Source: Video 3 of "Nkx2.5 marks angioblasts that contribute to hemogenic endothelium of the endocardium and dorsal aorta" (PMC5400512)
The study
The authors electroporate enhancer reporters into gastrulating chick embryos, culture them ex ovo and film them live to follow where heart, vessel and blood progenitors arise and where they go.

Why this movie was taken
It follows one reporter alone. A chick embryo was electroporated at stage 3 with Hb-en, a hemangioblast enhancer from the chick Cerberus gene driving GFP (green), previously reported to mark blood islands and migratory angioblasts in the yolk sac. Labelling depends on which cells took up the plasmid. After overnight culture it was filmed from about stage 6 to stage 11–12. Single panel, bright field (grey) merged with GFP. Labels in the opening frame: cc, cardiac crescent (dashed outline); nt, neural tube; hn, Hensen's node; ee, extraembryonic; ap, area pellucida. Labels that may come later: da, dorsal aorta; oft, outflow; inf, inflow. The related figure spans 24 h; frame interval and scale are not given. Many frames are repeats; the last is nearly black.

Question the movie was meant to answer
Where are the GFP-positive cells at the start, do they move, and where are they by the end?

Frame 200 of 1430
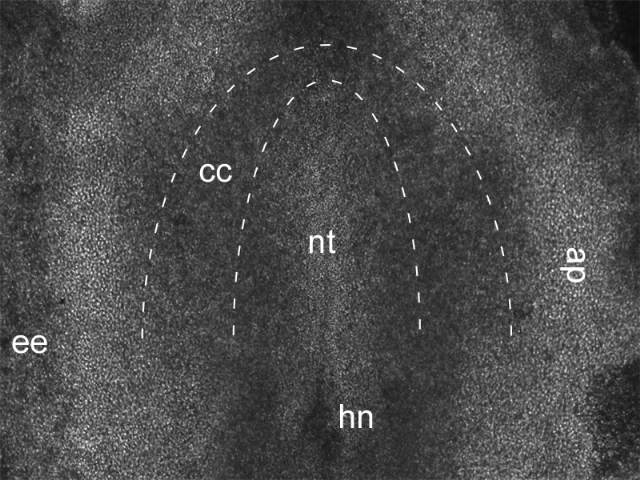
The chick embryo is finishing gastrulation at its head end and setting out the tissues that will build its first heart and vessels. Hensen's node marks the front of the primitive streak, the neural plate (labelled neural tube) lies ahead of it, and the cardiac crescent arches around the anterior end with a limb on each side. In chick generally, mesoderm leaves the streak and spreads anteriorly and laterally; cardiac precursors then converge on the midline as the foregut folds, fusing into a heart tube, while angioblasts assemble endocardium, dorsal aortae and yolk-sac vessels, where blood islands also form. Hb-en asks where cells using this hemangioblast enhancer start and whether they enter the embryo's own heart and vessels or stay extraembryonic. GFP will report enhancer activity only in cells that took up plasmid, so unlabelled cells are uninformative.

The embryo still looks flat, consistent with about stage 6: the node remains close behind the neural plate, and I see no somites, closed neural tube or heart tube. The crescent is an outlined territory rather than a distinct structure. No GFP-positive cells are discernible, but this may be a bright-field-only view, so it does not show that the enhancer is silent.

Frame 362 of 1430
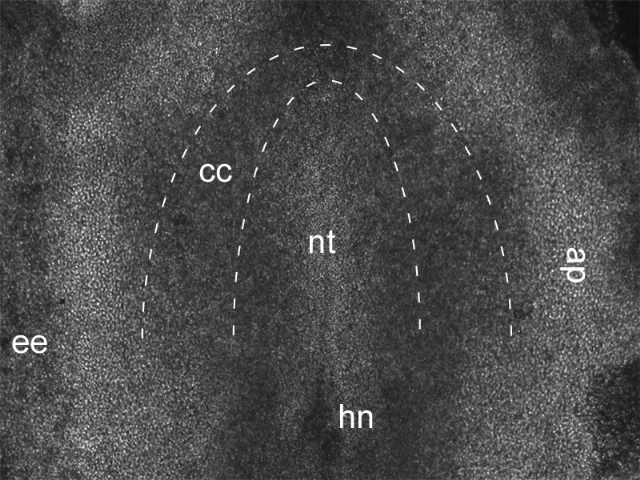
The embryo has not visibly changed. Hensen's node, the neural plate, the area pellucida and even the fine cell texture within the cardiac crescent all sit where they were, and no GFP-positive cells have appeared. Living tissue at this stage would not hold so still: in chick embryos generally, the node regresses, the head fold lifts and mesoderm cells keep migrating between the epithelial layers. This is therefore most likely one time point held on screen for the labels, and the stillness says nothing about whether crescent cells are stationary or the enhancer is inactive.

The interval still leaves us with a stage 6-like embryo as the anatomical reference. Once GFP is shown, the useful distinction will be between labelled cells inside the crescent, which could contribute to heart or embryonic vessels, and those lying farther out toward the extraembryonic territory, where yolk-sac vessels and blood islands form.

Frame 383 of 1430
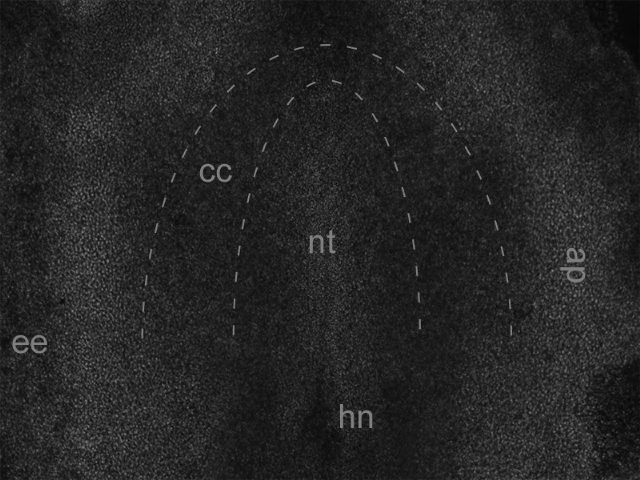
The embryo has not changed over this interval. Hensen's node, the neural plate, the crescent territory and the cell texture of the area pellucida all keep their exact positions while the tissue and the printed labels dim together. Fading that affects the lettering as much as the cells is an editing transition, so it says nothing about tissue opacity, cell death or loss of enhancer activity.

This supports the earlier reading that a single stage 6-like time point was held on screen for orientation. No GFP-positive cells have been shown yet, so where Hb-en is active at the start remains open. The anatomy to carry forward is a flat embryo, with heart-forming territory on both sides of the neural plate and the extraembryonic region, where the yolk-sac vessels and blood islands will form, lying farther out.

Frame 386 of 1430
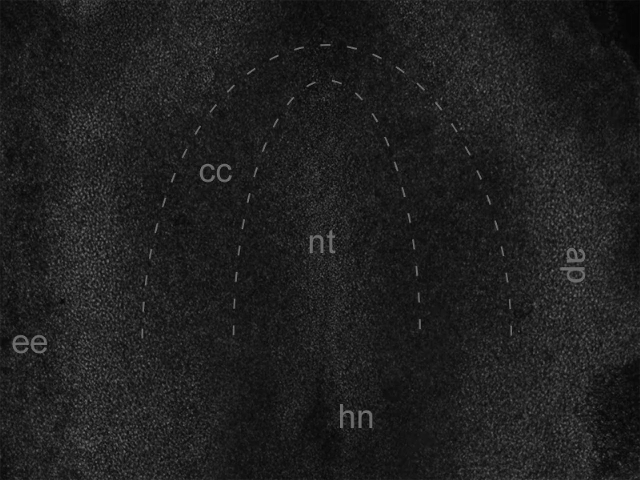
The embryo did not visibly change. Hensen's node, the neural plate, both limbs of the cardiac crescent territory and the cell texture of the area pellucida beside it all hold their positions, while the tissue and its labels go on dimming together. The same stage 6-like moment is therefore still fading out, and the dimming carries no information about the cells.

No GFP-positive cells are discernible, in the crescent or farther out, so this interval cannot say which mesoderm cells are using Hb-en or whether they move. The question stays open until the time-lapse itself begins. Because the embryo was electroporated at stage 3 and cultured overnight, cells that took up the plasmid have probably had time to make GFP if the enhancer is active in them, so labelled cells could be present from the first live frame.

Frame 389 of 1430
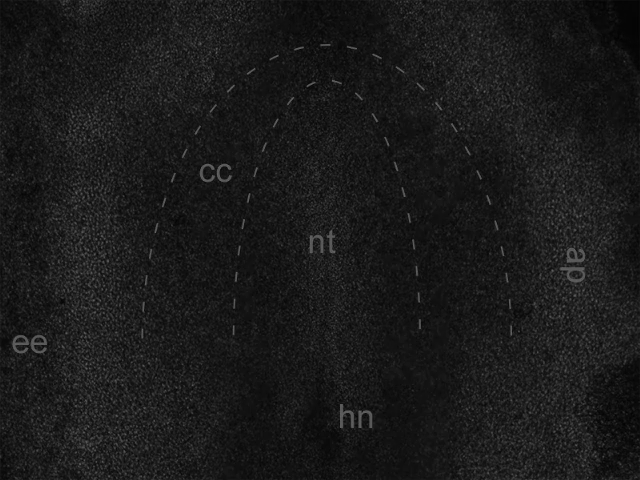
The embryo did not visibly change: Hensen's node, the neural plate, both limbs of the crescent territory and the cell mosaic of the area pellucida keep their positions as the held stage 6-like view fades further. Cell texture looks smoother in parts of the crescent and beside the node, but this is most likely lost to compression in the darkest areas, so it should not be read as mesoderm thinning or cells leaving.

No GFP-positive cells can be made out, even with the dim view brightened. That still does not show Hb-en to be silent, because this may be a bright-field-only image. Where the enhancer is active at the start, and whether those cells move, remains untested until the live sequence begins.

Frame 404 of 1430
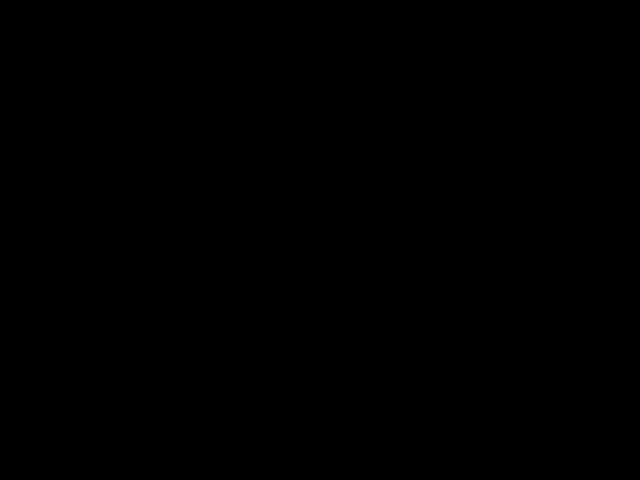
The embryo is no longer visible: the held stage 6-like view has faded completely to black, so this interval carries no information about its cells. Until the image was lost, Hensen's node, the neural plate, the crescent territory and the area pellucida kept their positions and dimmed along with the printed labels, as expected of an editing transition rather than tissue loss or death.

No GFP-positive cells appeared before the view went dark, and the blackness cannot be read as the Hb-en reporter being off. The stage 6-like anatomy remains the only reference so far. When the embryo returns, its stage will need to be judged afresh from node position, head fold and somites, because the black gap gives no measure of how much developmental time has passed. Where the labelled cells start, and whether they move, is still untested.

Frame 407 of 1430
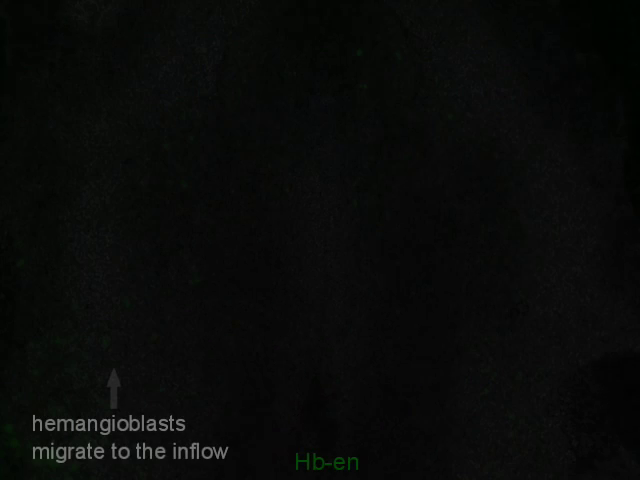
Hb-en is already active in some cells as the embryo returns to view. The first faint GFP-positive cells lie mostly far lateral and posterior on one side, toward the extraembryonic territory, with only isolated specks nearer the midline, anteriorly and on the opposite side. That placement fits hemangioblast-type mesoderm outside most of the heart-forming territory, but it is provisional: the view is still very dark, and patchy plasmid uptake could explain the one-sided bias. The GFP is emerging with the tissue and lettering, so its appearance does not mean the enhancer has just switched on. It also makes it more likely that the earlier labelled view simply omitted GFP.

The caption says hemangioblasts migrate to the inflow, and its arrow points anteriorly. This is the authors' conclusion; no cell has yet been seen to move. If it holds, lateral-posterior cells should advance toward the heart's future venous end. Stage cannot yet be judged.

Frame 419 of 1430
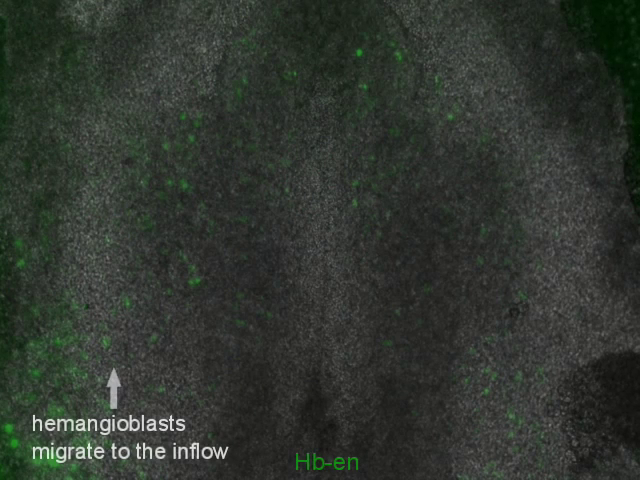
Hb-en is active in two settings at the start: a dense lateral-posterior group at the border with the extraembryonic territory, and dispersed single cells within the embryo. The dense group is strongest on one side, with a smaller counterpart opposite. The scattered cells lie along both sides of the heart-forming territory and in its anterior arch, largely sparing the axial midline. This corrects my last note, which made the inner and anterior cells too rare; near-darkness hid them.

The group near the yolk-sac border fits blood-island and angioblast precursors. The dispersed cells are probably angioblasts or endocardial precursors mixed among unlabelled neighbours, but GFP alone cannot settle fate, and mosaic plasmid uptake could also produce scatter.

No cell visibly migrates: GFP-positive cells keep their positions as they brighten with the tissue and lettering, so this is not rising enhancer activity. The embryo still looks flat, without somites or a heart tube, consistent with about stage 6, giving the starting map for the predicted anterior movement.

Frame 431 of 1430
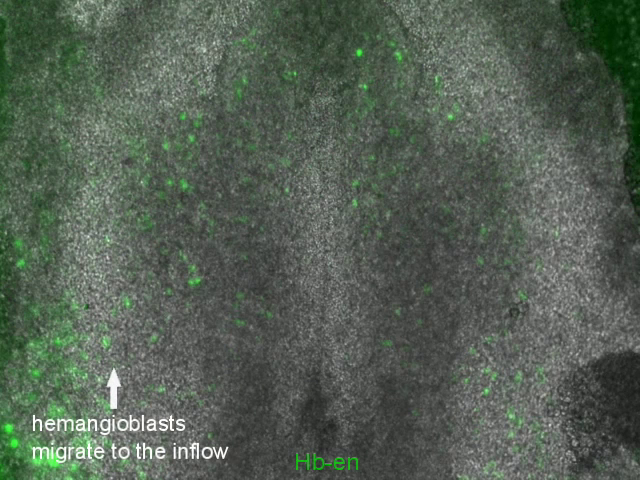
The embryo did not visibly change. Hb-en-positive cells, including a short file of about four beside the heart-forming territory, keep their positions as tissue and lettering finish brightening together. This is still the opening moment, so neither migration nor rising enhancer activity has been shown.

The clearer view strengthens the starting map: a crowded lateral-posterior population at the extraembryonic border, a sparser counterpart opposite, and separate cells through the lateral and anterior mesoderm on both sides, with few on the axial midline. Because some labelled cells already lie well inside the embryo, GFP found later in the heart or vessels need not all come from the posterior border; individual cells must be followed. The file could be neighbouring angioblasts or recent sister cells, which a still view cannot distinguish. The diffuse haze at the outer margins, some of it beyond the tissue edge, is probably yolk autofluorescence or background, so only discrete cells count as reporter-positive.

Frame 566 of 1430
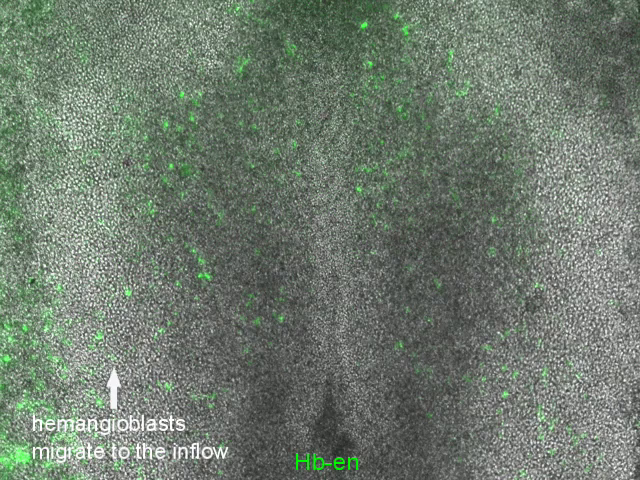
The embryo has begun to grow and lengthen, carrying the Hb-en-positive cells along with the tissue. After the held opening moment, anterior GFP-positive cells on both sides advance headward together, while those beside the posterior axis hardly advance. The dark midline wedge, probably the node region, shifts slightly tailward. Posterolateral cells move outward on both sides, and the dark extraembryonic tissue beside the less labelled side starts to leave the field. Spacing grows by just under a tenth along the axis and, posteriorly, by about as much across it, which fits axial extension plus spreading of the cultured blastoderm.

Most labelled cells keep their neighbours: the short file beside the heart-forming territory stays a file. This is therefore mainly bulk tissue movement, not yet evidence for individual migration to the inflow. Cells flanking the posterior axis shift sideways on both sides, but the midline leans the same way by about the same amount, so they have not yet converged on it. The crowded border population persists, but many of its cells are too dense to follow individually. Sharper cell mosaic probably reflects focus. No somites or heart tube are discernible.

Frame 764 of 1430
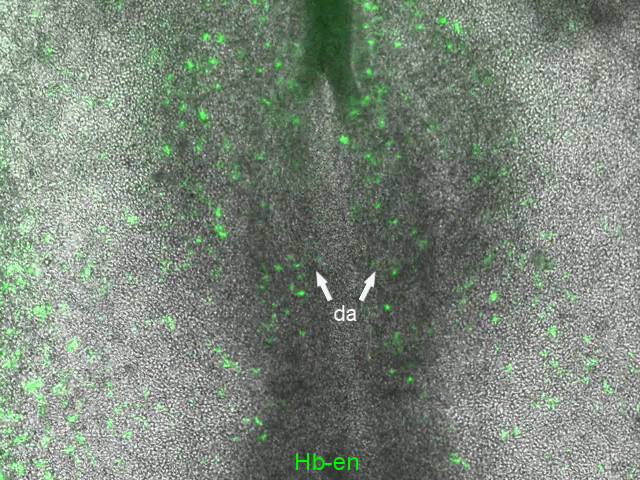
The Hb-en-positive cells nearest the embryo are converging on the axis as the head folds up. The neural folds rise and meet anteriorly into a dense neural tube, still diverging into a V behind. The node wedge leaves the field tailward, fitting node regression plus axial extension. All this happens early; afterwards the embryo is held still for labels.

Labelled cells beside the axis shift forward and inward into two loose groups flanking the midline, where the authors mark the future dorsal aortae. They are probably aortic angioblasts, but no lumen or continuous cord is visible. More laterally, the four-cell file moves forward and slightly inward, still together. Cells at the inner edge of the crowded border population instead move headward and slightly outward, so they are not yet approaching the inflow. Earlier work likewise describes Hb-positive cells moving away from the embryo into extraembryonic aggregates by stage 7 (PMC3273444). On the opposite side, posterolateral cells advance headward and slightly inward.

Neighbouring cells share direction, and the bright-field tissue around them moves much the same way, so tissue movement probably carries much of this. The neural tube's diffuse signal is probably background from thick tissue, not Hb-en activity.

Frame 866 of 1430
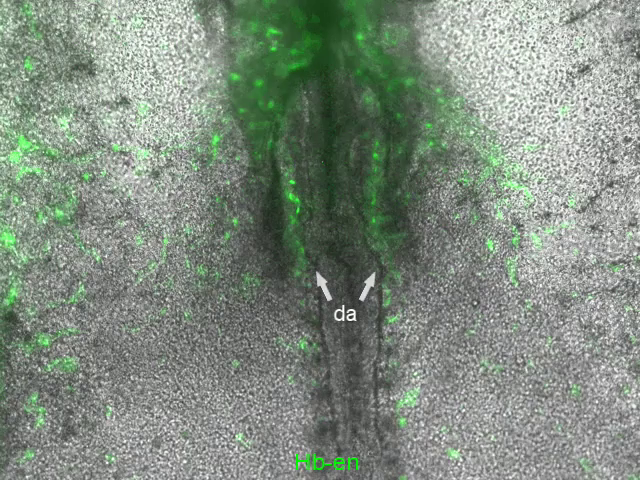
The Hb-en-positive cells are assembling into vessel-like cords while folding brings the heart-forming tissue to the midline. Neural fold closure zips tailward, and block-like somites appear beside the narrowed axis. The loose paraxial cells line up into two rows, first anteriorly and then progressively tailward, becoming almost continuous cords beside the neural tube. This strengthens their identification as dorsal aortic angioblasts, although no lumen is resolved.

More laterally, labelled cells on both sides stream headward and inward, then crowd across the midline at an arch that is probably the anterior intestinal portal, where the heart tube forms. On the less labelled side, the posterolateral group itself travels in this stream and lines up as an oblique trail leading to the arch, fitting a future inflow root and vitelline vein. Here movement toward the inflow can be followed rather than inferred. The denser border population opposite drifts headward but stays lateral, its dispersed cells giving way to clumps and elongated strands, as in a forming vascular plexus.

The surrounding tissue moves in nearly the same direction and almost as fast, so folding probably carries much of the convergence; the new alignment and elongation suggest that cells also rearrange actively. Blood flow is not evident.

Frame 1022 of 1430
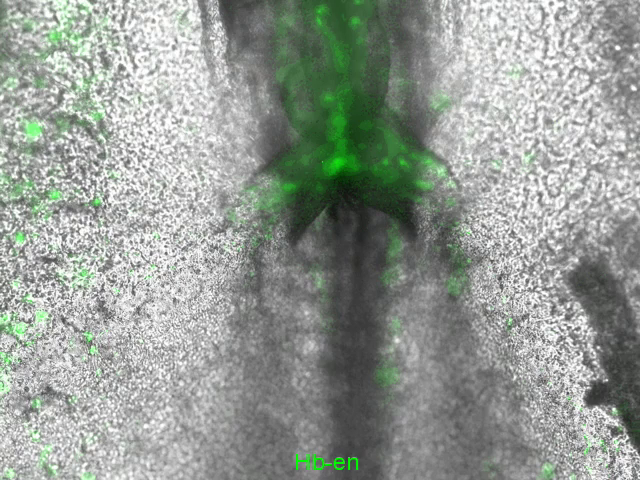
The embryo is building its heart tube from front to back, and Hb-en-positive cells now occupy its core and inflow roots. The arch of the anterior intestinal portal at first holds its place while the somite-bearing axis slides headward beneath it; once the axis slows, the arch advances tailward, covering about half again the distance the axis slid. The two meet in opposite directions, which fits zipping of the ventral folds on a still-moving axis. As the two sides meet, the labelled band across the arch becomes an inverted Y: a bright midline cord inside a broader, darker tube, with two arms spreading toward the yolk sac. The cord is probably endocardium and the tube wall myocardium, whose diffuse glow may be thick-tissue background.

On the less labelled side, cells of the oblique trail keep moving headward and inward until they reach the outer end of the inflow arm, leaving a thinner strand behind that is probably a forming vitelline vein. This is the movie's clearest evidence that cells from beside the embryo supply the inflow; inside the arm, labelled cells blur together and cannot be followed further. Most of the dense border population opposite remains in the yolk sac.

The aortic cords disappear anteriorly beneath the portal and blur alongside the somites farther back, so their fading suggests covering and defocus rather than regression. Neither heartbeat nor blood flow is evident.

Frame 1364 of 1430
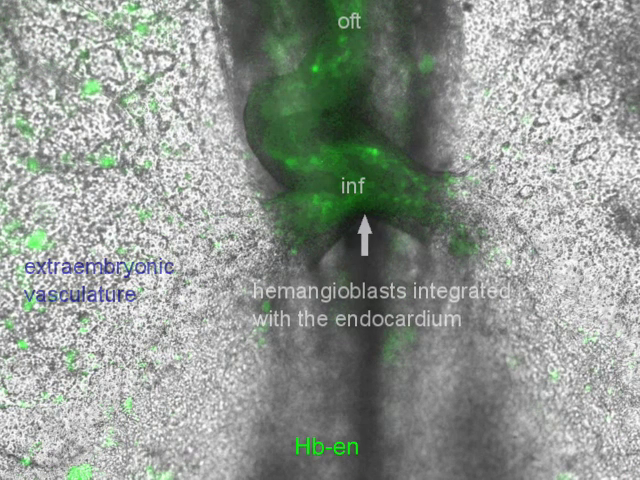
The heart tube is looping, and its Hb-en-positive lining bends with it. The straight tube first bulges to one side, then becomes a C-to-S-shaped heart, after which the embryo is held still for labels. If this is a ventral view, as the portal crossing over the axis suggests, the bulge is toward the embryo's right, the usual direction, and fits stage 11-12. Myocardial growth and shape change probably drive the bend.

The midline cord becomes a curved trail from inflow to outflow, with few discrete cells along the unlabelled outer rim of the bulge. This fits endocardium inside myocardium, though no second marker confirms it. Beside one inflow arm, the labelled strand compacts into a patch nearly joining it as the portal advances, strengthening the inflow contribution without proving where each cell came from.

Other GFP-positive cells stay in the yolk sac, among dark branching outlines that are probably vascular plexus. They are not stationary: clumps beside the bulge shift headward and inward, toward the heart, while those farther back move mainly headward, as if the plexus is being drawn toward the embryo, but they do not reach it. Only fragments of the aortic cords remain visible. Heartbeat and blood flow cannot be judged.

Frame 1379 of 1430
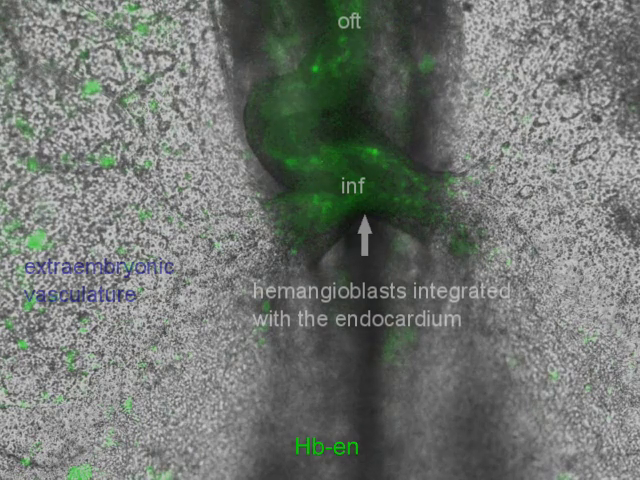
The embryo did not visibly change: the looped heart, its Hb-en-positive inflow and outflow, and the labelled cells of the yolk sac keep their positions while tissue, GFP and lettering dim together. This is the held final moment starting to fade out, so the weaker GFP does not mean the enhancer is shutting off or labelled cells are being lost. The motionless heart is not evidence of arrest either; chick hearts generally begin beating at about stage 10, but a held image cannot show contraction.

The end map therefore stands: Hb-en-positive cells lie along the heart from inflow to outflow, most densely at the inflow and its two roots, while others remain scattered in the extraembryonic vasculature. The authors' caption says hemangioblasts have integrated with the endocardium. The cells' position inside the tube fits that, but integration into the lining itself would need sections or an endothelial marker.

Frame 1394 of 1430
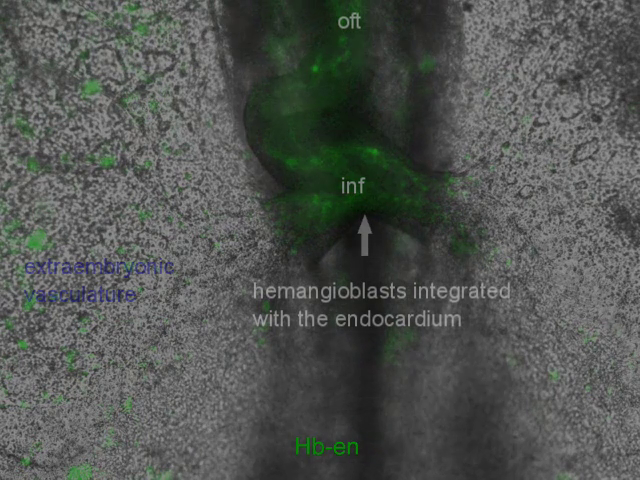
The embryo did not visibly change. The looped heart, the portal arch, the Hb-en-positive cells of the inflow and its two roots, and those scattered through the extraembryonic vasculature all keep their positions while the held final moment dims further, lettering included. The fading therefore says nothing about enhancer activity or cell survival.

One limit applies to this end map. GFP is generally stable for many hours, so a labelled cell in the heart shows that it, or its recent ancestor, used Hb-en at some point, not that the enhancer is still active there. That persistence makes the reporter useful for following descendants. The end map alone cannot separate cells that came from beside the embryo from those that already lay within the heart-forming region. The live phase showed a posterolateral stream reaching one inflow arm, and crescent cells folding in as well, so both sources probably contribute; their shares inside the heart would need continuous single-cell tracks.

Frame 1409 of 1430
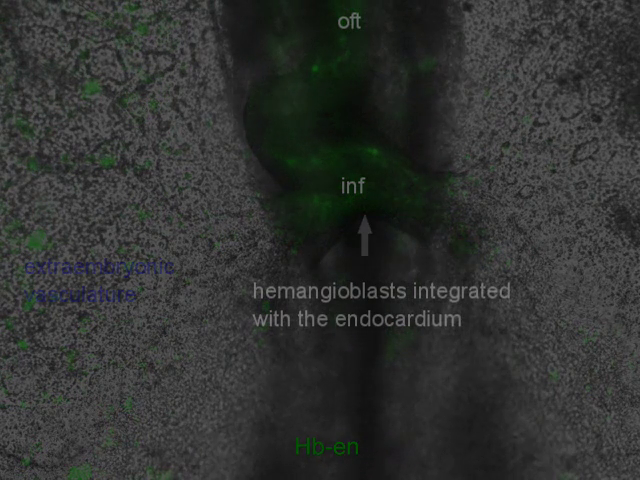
The embryo did not visibly change. The looped heart, the portal arch, the Hb-en-positive cells of the inflow and its roots, and the scattered extraembryonic cells all keep their positions as the held stage 11-12 view fades further with its lettering. The faintest GFP-positive cells, such as those in the bulge of the heart, drop toward the limit of visibility first because they started dimmest, so no cells are being lost.

The most distinct labelled cells are clumps in the extraembryonic vasculature, followed by those of the inflow and outflow, with much less distinct signal in the bulge between them. Within the heart, that unevenness could mean that endocardial precursors using Hb-en contribute most at its two ends, but patchy plasmid uptake or the greater depth of the lining within the thick bulge could produce it too. A single labelled embryo cannot separate these.

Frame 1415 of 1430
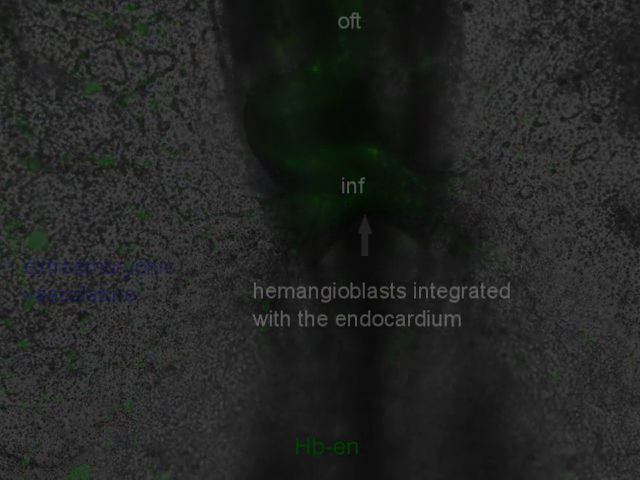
The embryo did not visibly change. The looped heart, the portal arch and the Hb-en-positive cells of the inflow, the outflow and the yolk sac keep their positions while the held stage 11-12 view dims further along with its lettering. Separate cells in the inflow roots now merge into a smooth haze, most likely because compression discards faint detail, so this is not cells fusing into a continuous lining or leaving.

Clumps in the extraembryonic vasculature, most on one side, remain the most distinct labelled cells. Part of the Hb-en-positive population therefore remains outside the embryo at the end, probably as yolk-sac endothelium or blood precursors, while another part lies in the heart. The enhancer's use does not by itself commit a cell to the endocardium; position and local signals probably help decide.

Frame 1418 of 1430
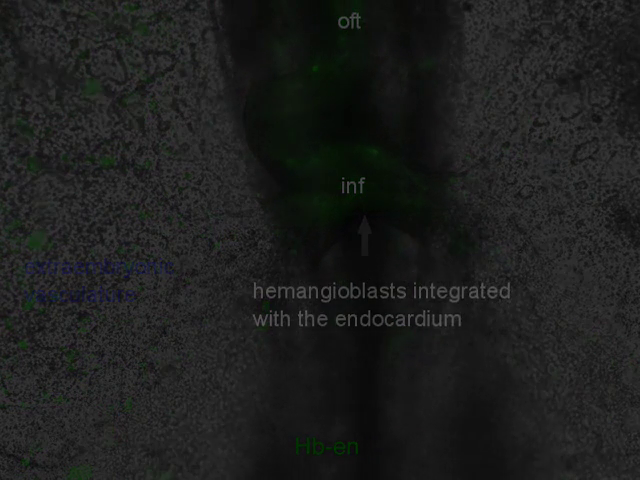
The embryo did not visibly change. The looped heart, the portal arch, and the Hb-en-positive cells of the inflow, outflow and yolk sac stay in place while the held stage 11-12 view dims with its lettering, so neither enhancer shutdown nor cell loss is shown.

With the dim view brightened, the heart's labelled band spans the midline above the portal and reaches both inflow roots, whereas labelled yolk-sac cells remain mostly on one side. The imbalance was milder at the start, and the less labelled side then sent its posterolateral cells into its inflow arm. Its sparse yolk sac may therefore partly reflect cells having moved into the embryo, rather than a root filled without local supply. Labelled mesoderm already inside the embryo on both sides probably contributed too. Some of the smooth glow through the thick bulge is probably out-of-focus light, so it does not show that the myocardium uses Hb-en.

